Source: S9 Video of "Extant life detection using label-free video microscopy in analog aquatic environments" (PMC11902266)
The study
The authors take a field digital holographic microscope to extreme aquatic sites and ask whether active motion, shape and optical properties can serve as signs of living microbes.

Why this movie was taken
It belongs to a temperature series on unlabelled water from a hot saline pool at the Salton Sea, California (39°C at source, pH 6.9, 3.4% NaCl), recorded at 22, 25, 30 and 42°C. This is the 42°C recording. No dye is used; the single grey panel appears to be an amplitude reconstruction at 405 nm, in which chlorophyll absorbs strongly and looks dark. A figure that seems to show the same field describes several filaments with a cloud of putative cells/organics. The corner number runs from 0 to 74 and appears to be a frame count, not a clock. The paper describes a 45 s recording at 42°C and a maximum of 15 frames per second; the real interval between these 75 frames is not stated. Scale bar 50 µm.

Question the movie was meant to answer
At 42°C, does anything in the field move other than by drift or Brownian motion, and if so, what moves and how?

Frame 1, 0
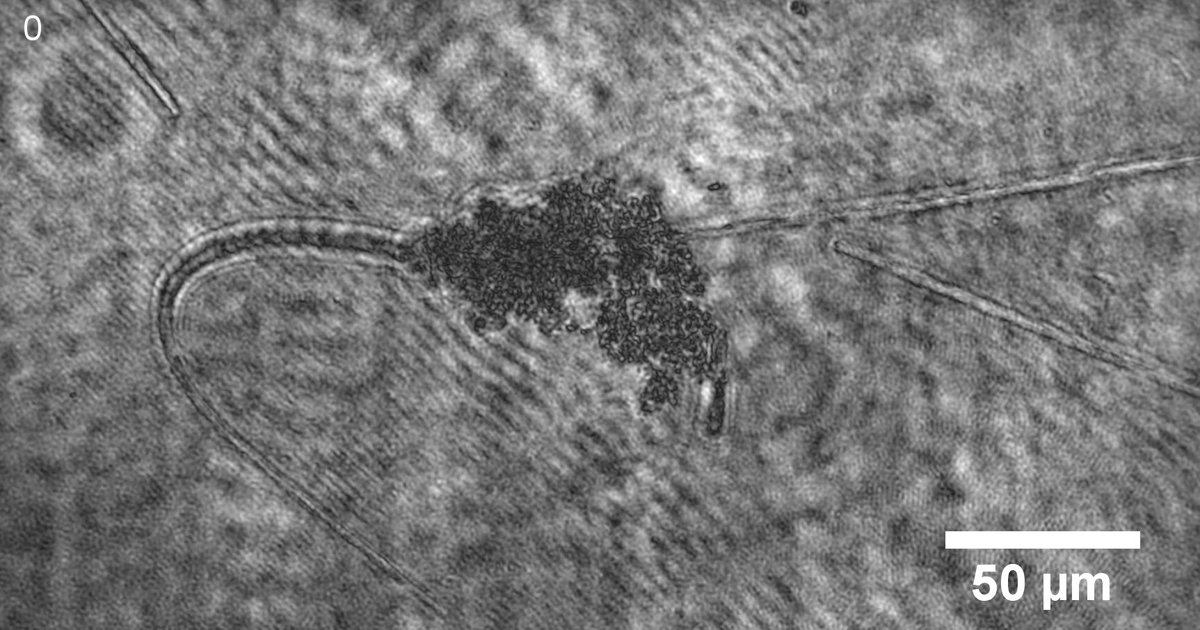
The pool water holds a small microbial community: several long filaments, most likely filamentous cyanobacteria, around a clump roughly 80 µm across of putative cells and organic matter. In cyanobacteria generally, a filament is a chain of cells working as one unit. Many kinds glide along their long axis and can reverse direction; they need something to adhere to and push against, such as a surface, slime or another filament. Type IV pili are needed for gliding in some species (PMC8794177), but the source of the force is still debated for most (PMC11178357). The recording tests whether such machinery runs at 42°C, slightly above the pool's 39°C. Drift should carry neighbouring loose objects along together, and Brownian motion barely shifts filaments this long, so one filament sliding along its own axis or flexing independently would point to active motility.

At the start, one thick filament, its dark core about 4–5 µm wide, leaves the clump and bends back in a smooth hairpin, so it is flexible and possibly held at the clump. Its mottled, faintly banded core fits stacked pigmented cells, although thickness and scattering also darken it, as they do the clump. The bend continues into a fainter, thinner stretch, either the same filament leaving focus or a second one. Straighter, paler filaments lie nearby, two with visible free ends that can serve as position markers. A single frame cannot yet show who moves.

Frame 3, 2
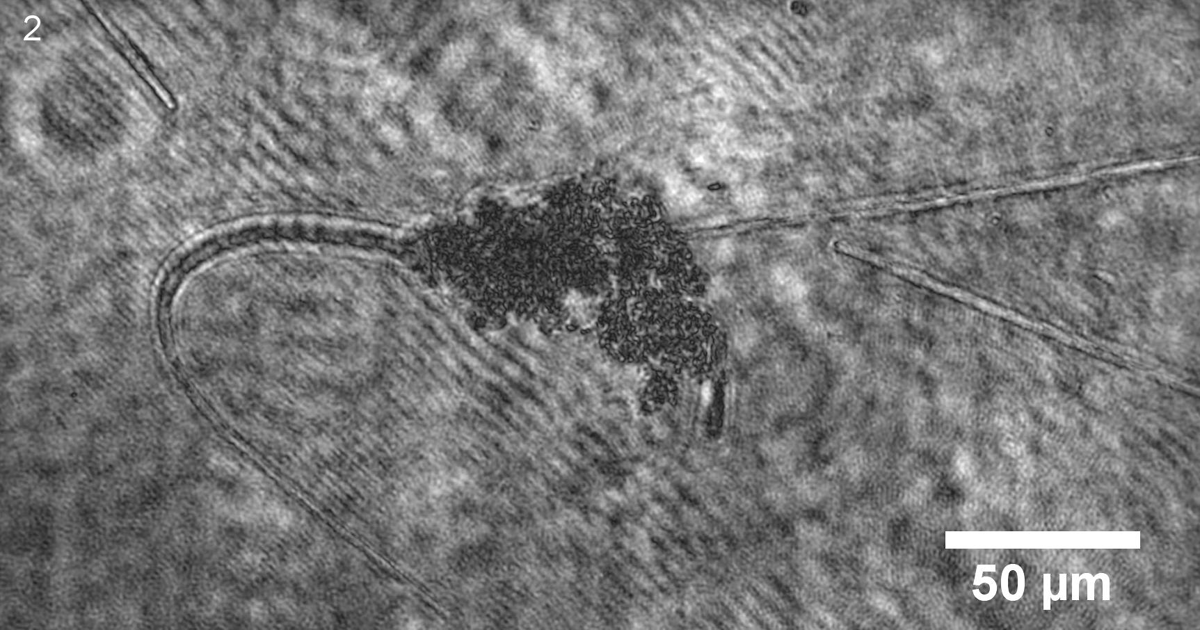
Two filaments move at once. One free filament, beyond the hairpin bend, is probably gliding: its end withdraws roughly 1.5 µm along its own axis, away from the clump, in two similar small steps. The clump and the free filament end on its far side hold their places, so drift of the whole field cannot explain this. Sliding lengthwise without turning fits a chain of cells pushing together in one direction; the cells and their motors are not resolved, and a local current or a pull on the hidden part remains possible. If the 75 frames span the 45 s recording, the speed would be a little over 1 µm/s, within the range known for gliding cyanobacteria (PMC12286601), but that timing is a guess.

The thick hairpin filament flexes too. Its arch rises by about 1 µm, including the stretch close to the clump, while the thin lower limb stays put. Its bands shift about 1 µm away from the clump along the chain, as expected if the filament is sliding outward into the loop, although rotation of oblique bands could look similar.

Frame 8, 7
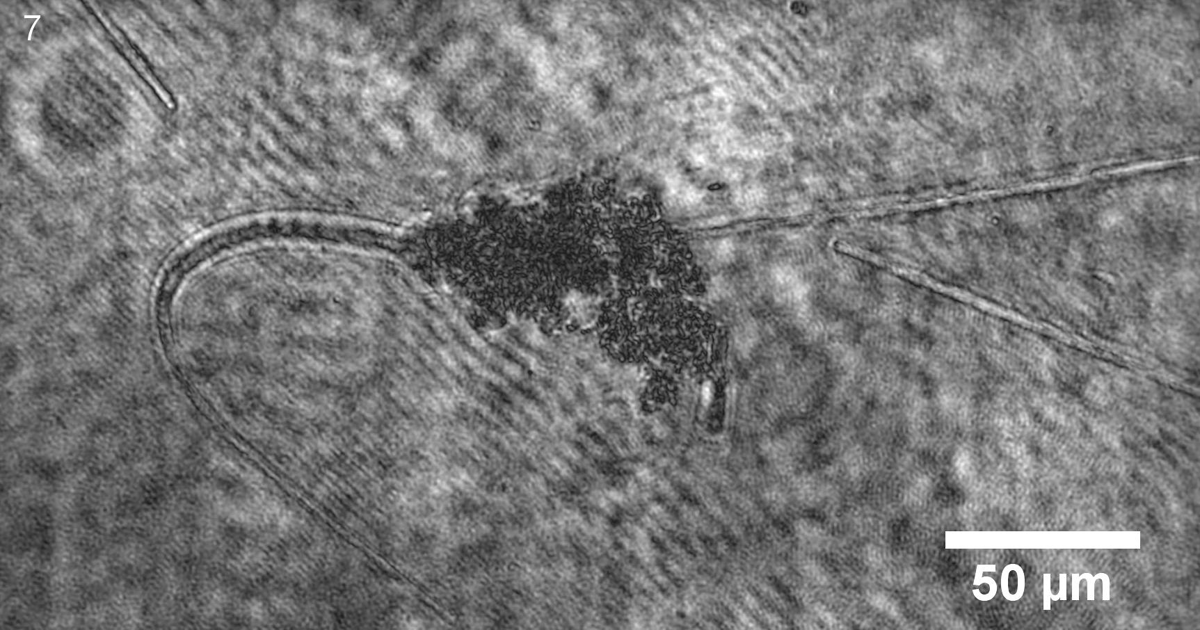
The free filament beyond the hairpin is no longer gliding: its end stays in place through all five frames. At its earlier pace of just under 1 µm per frame it should have withdrawn about 4 µm. Gliding cyanobacteria elsewhere often pause or reverse, so the motors may have stalled, but a brief tug could also have caused the first shift. This weakens the earlier case for gliding, and its estimated speed does not describe sustained travel.

The water is not quite still: several small loose specks creep together by roughly 1 µm, past the clump from the hairpin side toward its far side. A weak, steady current therefore runs here, yet neither free filament end follows it, and the clump stays put.

The hairpin's arch rises only about 0.5 µm more, and its bands shift outward by a similar amount, as would happen if the cell chain slid a little along its path; focus and interference also alter the bands. At the clump's far lower edge, the short protruding filament shortens by about 1.5 µm, abruptly and late, perhaps drawing inward. Whether it is the hairpin's other end is hidden by the clump.

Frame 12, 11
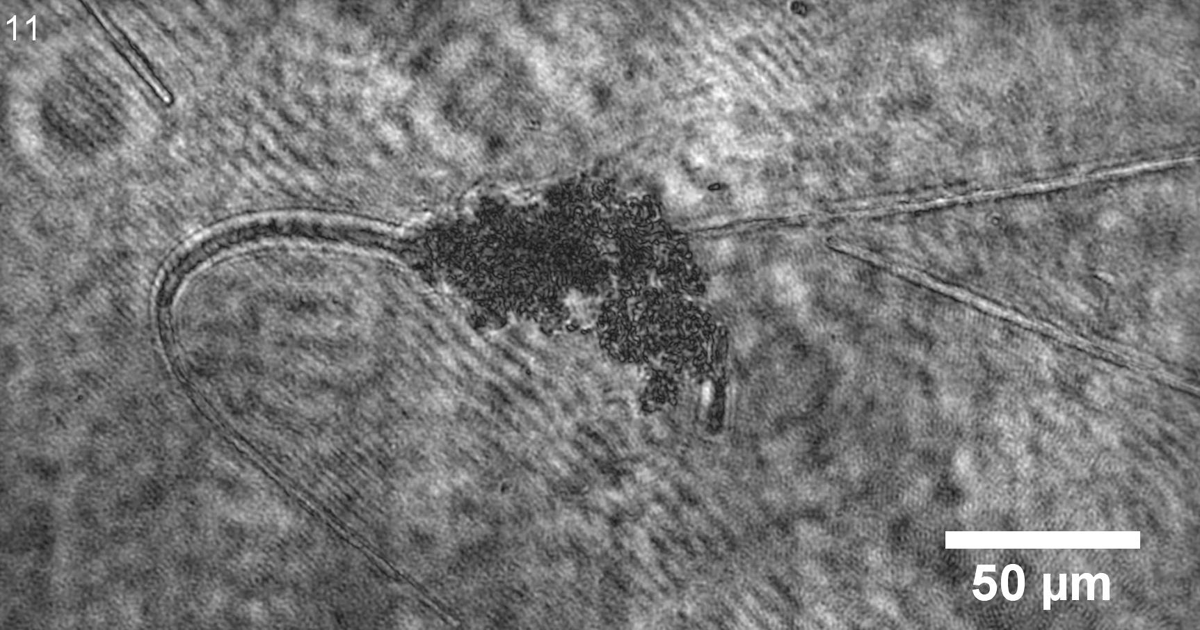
Two free filaments now look active. The one beyond the hairpin resumes withdrawing, its end backing away from the clump by roughly 2 µm along its own axis, in the same direction as before. The halt noted at clock 7 therefore looks like a pause, which strengthens the case for gliding. The free filament on the clump's far side, until now a fixed marker, advances its tip toward the clump by about 2 µm in steady steps.

Each filament follows its own axis while the clump and hairpin curve hold still, as expected if separate cell chains push against a surface or slime; no motors are resolved. Both shifts share a rough heading, but it runs against the slow creep of the loose specks, so the weak current cannot be carrying them.

The short protruding filament shows no further shortening, weakening the idea that it is drawing inward. The hairpin's arch and bands barely move, so its sliding has paused.

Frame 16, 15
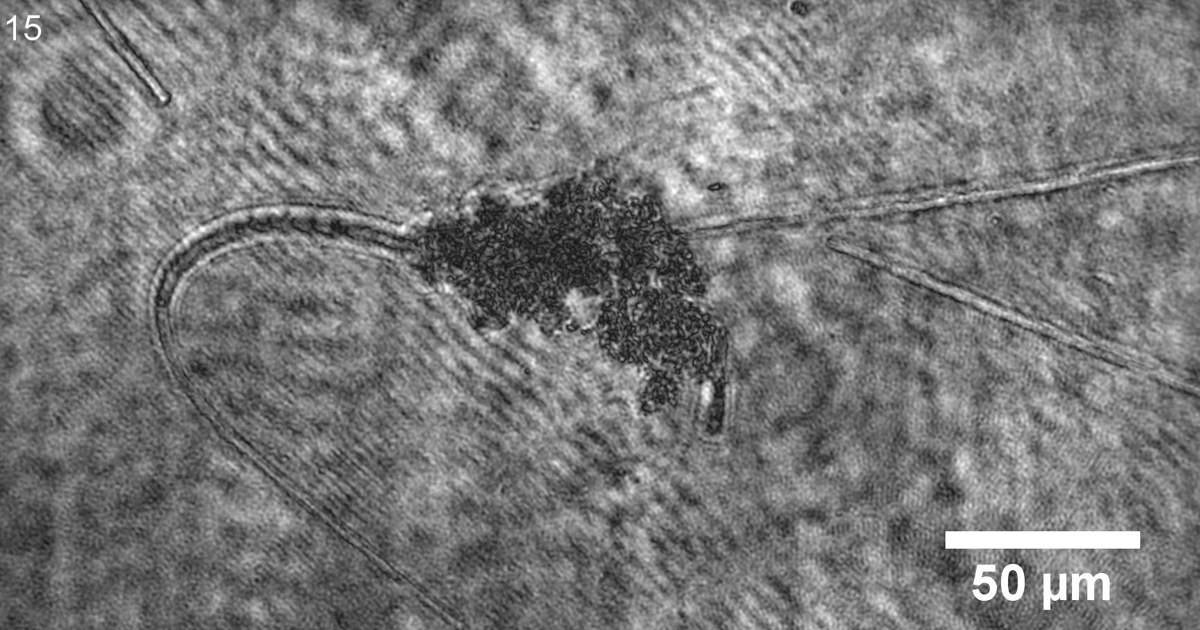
The hairpin filament flexes again: its loop widens, with the thick arch bowing outward by a little over 1 µm over these frames and the outer bend by about 0.5 µm, while the thin lower limb and the clump hold still. The stretch beside the clump rises by about 0.7 µm. The bands shift away from the clump by a little under 1 µm, so the loop probably bulges because the chain pushes more length into it from the clump side, as gliding chains can when their path is blocked. Rotation of the sharper oblique bands could mimic part of this shift, and a slight focus change could contribute. The creeping water flows toward the clump's far side, not outward against the arch, so it is an unlikely cause.

The free filament beyond the hairpin withdraws its end by less than 1 µm more, so it is slowing. The free filament on the clump's far side creeps on briefly, then begins to back away by about 0.5 µm. The two no longer move together, which also argues against a shared push. The short protruding filament shows no further withdrawal.

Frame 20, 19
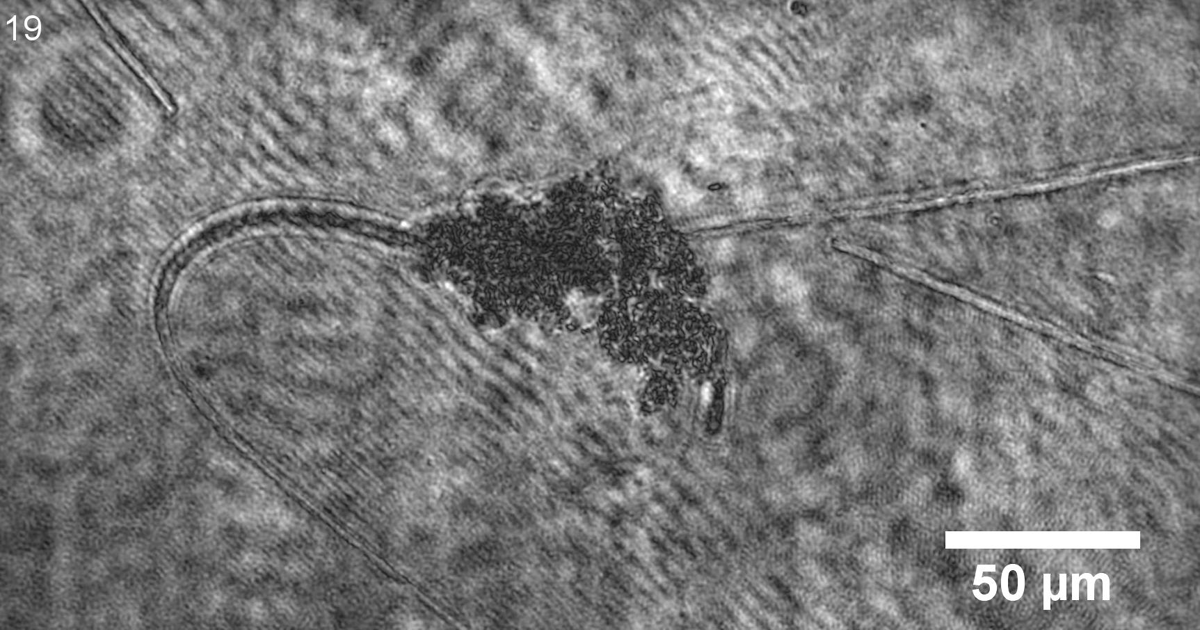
The free filament beyond the hairpin has probably reversed its gliding: its end advances about 3 µm along its own axis, toward the clump, in fairly even steps after the withdrawals noted earlier. Reversal is well known in gliding cyanobacteria; in one species most reversals take only seconds and the cells of a chain stay coordinated throughout (PMC12286601). The current is a weaker explanation, since the loose specks creep only about 1 µm in this time, at an unchanged pace. The free filament on the clump's far side backs away by about 1 µm.

The hairpin filament keeps flexing: its thick arch bows outward by another 1–1.5 µm, gradually, and the stretch beside the clump rises with it. The thin lower limb barely moves, so the whole loop is not being swept along. The bands march a further 1.5–2 µm away from the clump, similarly along most of the arch, and the loop lengthens with them. This is good evidence that the chain is sliding out of the clump into the arch, although rotation could add to the band shift. The clump's edge also draws back along the filament, so the root is not rigidly held.

A small dark particle has come into focus inside the loop beside the thin limb; it drifts slowly with the other specks.

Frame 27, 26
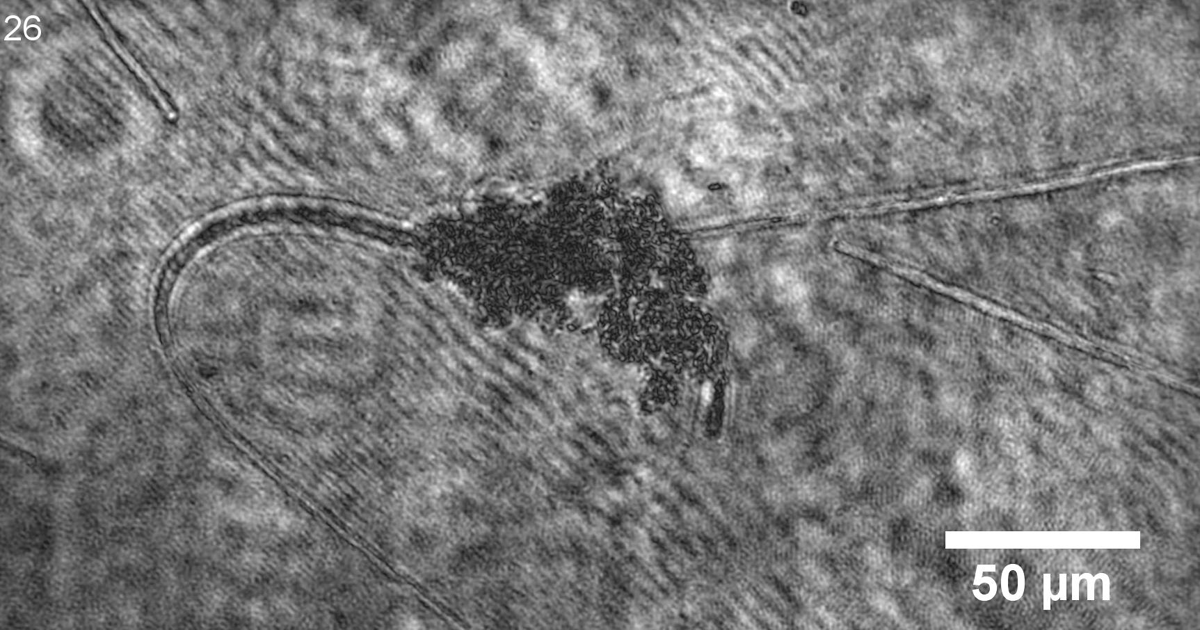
The free filament beyond the hairpin continues the reversed push by about 2 µm, then stops: its end moves early and holds almost still afterwards, having regained its starting position. Such stop-and-go motion fits cells whose grip changes unevenly, though this is a guess. The far-side free filament backs away by about 1 µm, also early, and the clump barely shifts.

The hairpin filament still bows outward, by less than 1 µm, so the arch is slowing. Its thick, dark core now reaches several micrometres farther around the bend toward the thin limb, but the bands shift by less than 1 µm, so most of this apparent advance is probably the bend rising into focus, with only a little chain fed out from the clump.

Another filament enters beyond the loop. Its blunt end first shows at the field's edge about two frames into this interval. It then moves about 6 µm farther into view, about 2 µm of it lengthwise and the rest a sideways sweep toward the arch. Because the end itself crosses the edge, the filament travelled in rather than merely coming into focus.

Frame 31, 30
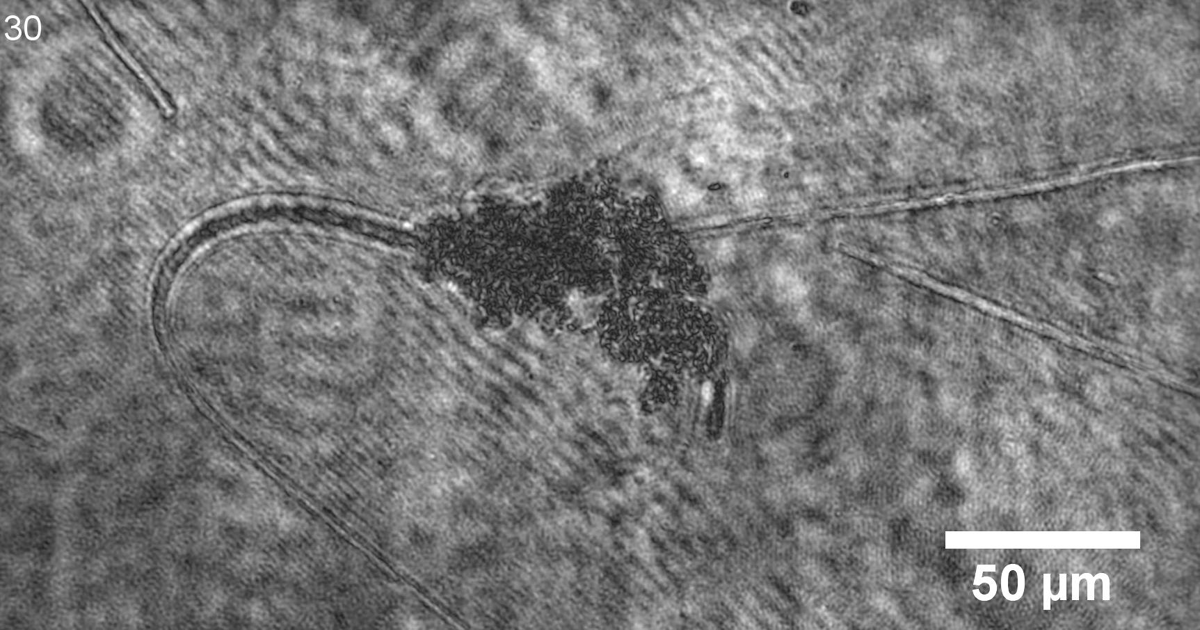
The filament outside the loop mainly swings sideways while also gliding slowly forward. Its visible end sweeps about 5 µm toward the arch side of the loop, its stretch at the field's edge shifts about 4 µm the same way, and the end gains perhaps 1.5–2 µm lengthwise. Because only its tip region is in view, the drive is hidden: it may be waving a free end, or pivoting as its out-of-view cells push against a surface. Sideways movements of filaments in liquid depend on type IV pili in one cyanobacterium (PMC8794177). A local eddy could also swing a loose filament, although the hairpin's lower limb, tens of micrometres away, shifts by less than 0.5 µm.

The two free filaments now both back away from the clump by roughly 1 µm, in nearly opposite directions. No common current would do this, so each chain probably drives itself; for the one beyond the hairpin it is another reversal. Both tips dim, so a slight focus change may contribute.

The hairpin bows only slightly, by about 0.5 µm at its outer bend, so any feeding of length into the arch is slow.

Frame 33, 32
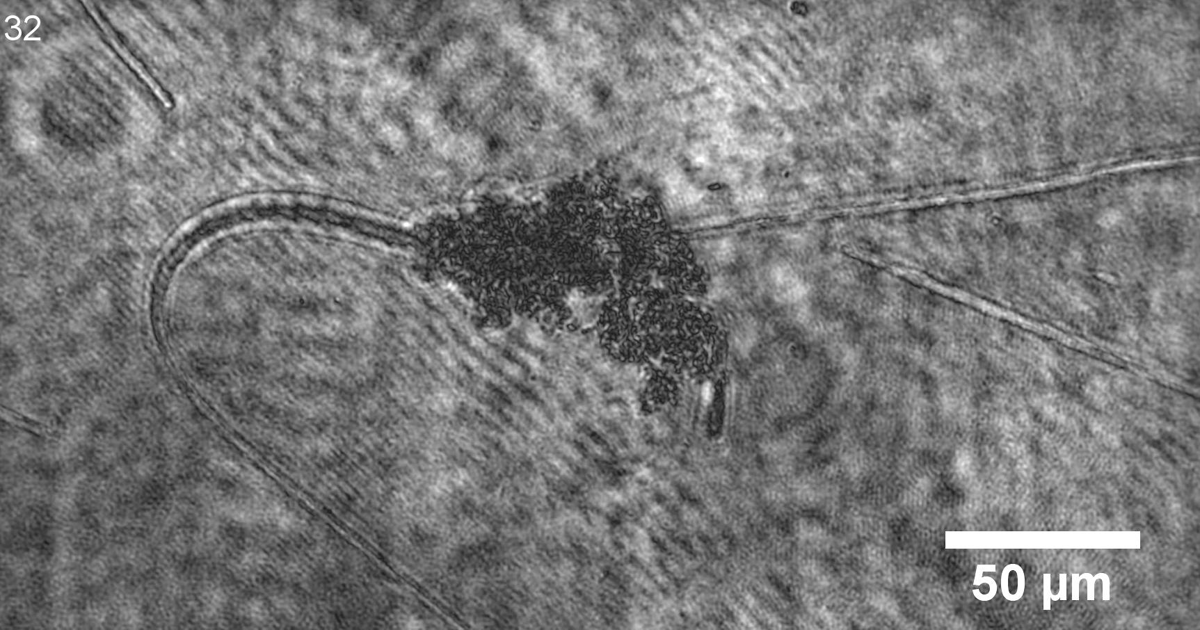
The free filament beyond the hairpin continues to glide away from the clump: its end withdraws nearly 2 µm in two similar steps. Continued travel in one direction makes the reversal suspected at clock 30 more convincing. The far-side free filament also backs off, by about 0.5 µm, in nearly the opposite direction. This favours separately driven cell chains over a shared current, although its tip is faint.

The filament outside the loop keeps sweeping sideways toward the arch. Its stretch at the field's edge now moves roughly 4 µm and its tip only 2–3 µm, so the motion is not simply a waving tip; cells out of view may be pushing it.

The hairpin's outer bend and its arch both bow outward by about 0.5 µm, perhaps because feeding continues slowly. The bands around the shoulder look more oblique, consistent with rotation or a focus change.

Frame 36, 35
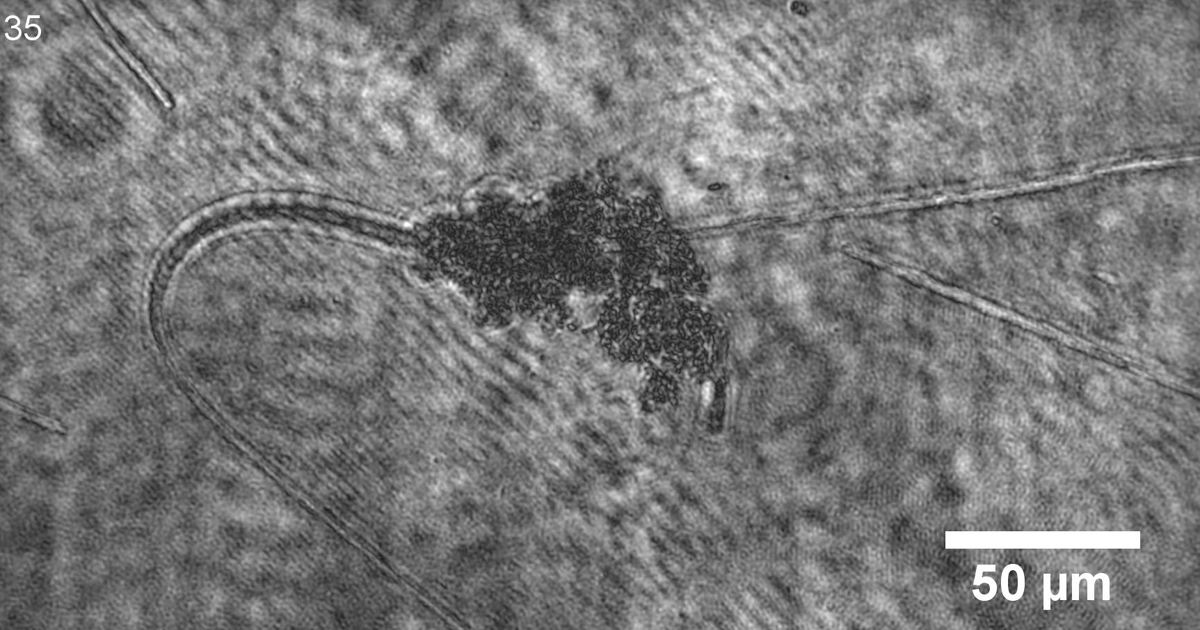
The filament outside the loop keeps swinging toward the arch, with only a slow glide. Its end and its stretch at the field's edge both shift sideways by about 2–3 µm, and the end gains roughly 1 µm lengthwise in small even steps. The faint tip and outline sharpen as the filament comes into focus, which makes it look as if it lengthens by several micrometres; most of that gain is not travel. Cells beyond the field may be pushing the chain as it pivots.

The free filament beyond the hairpin has paused again, its end staying in place after the recent withdrawal, and the far-side filament's tip also holds. One filament moving while two others rest argues against a current across the whole field as the driver, though not a local eddy. Such unsynchronised starts and stops suit chains that control their own motors.

The short filament protruding from the clump's lower edge draws in by about 1 µm after a long spell of slow re-extension.

The hairpin's arch and outer bend creep outward by less than 0.5 µm, so the bulging continues only slowly. Bands along the bend still rearrange, consistent with slight sliding or rotation.

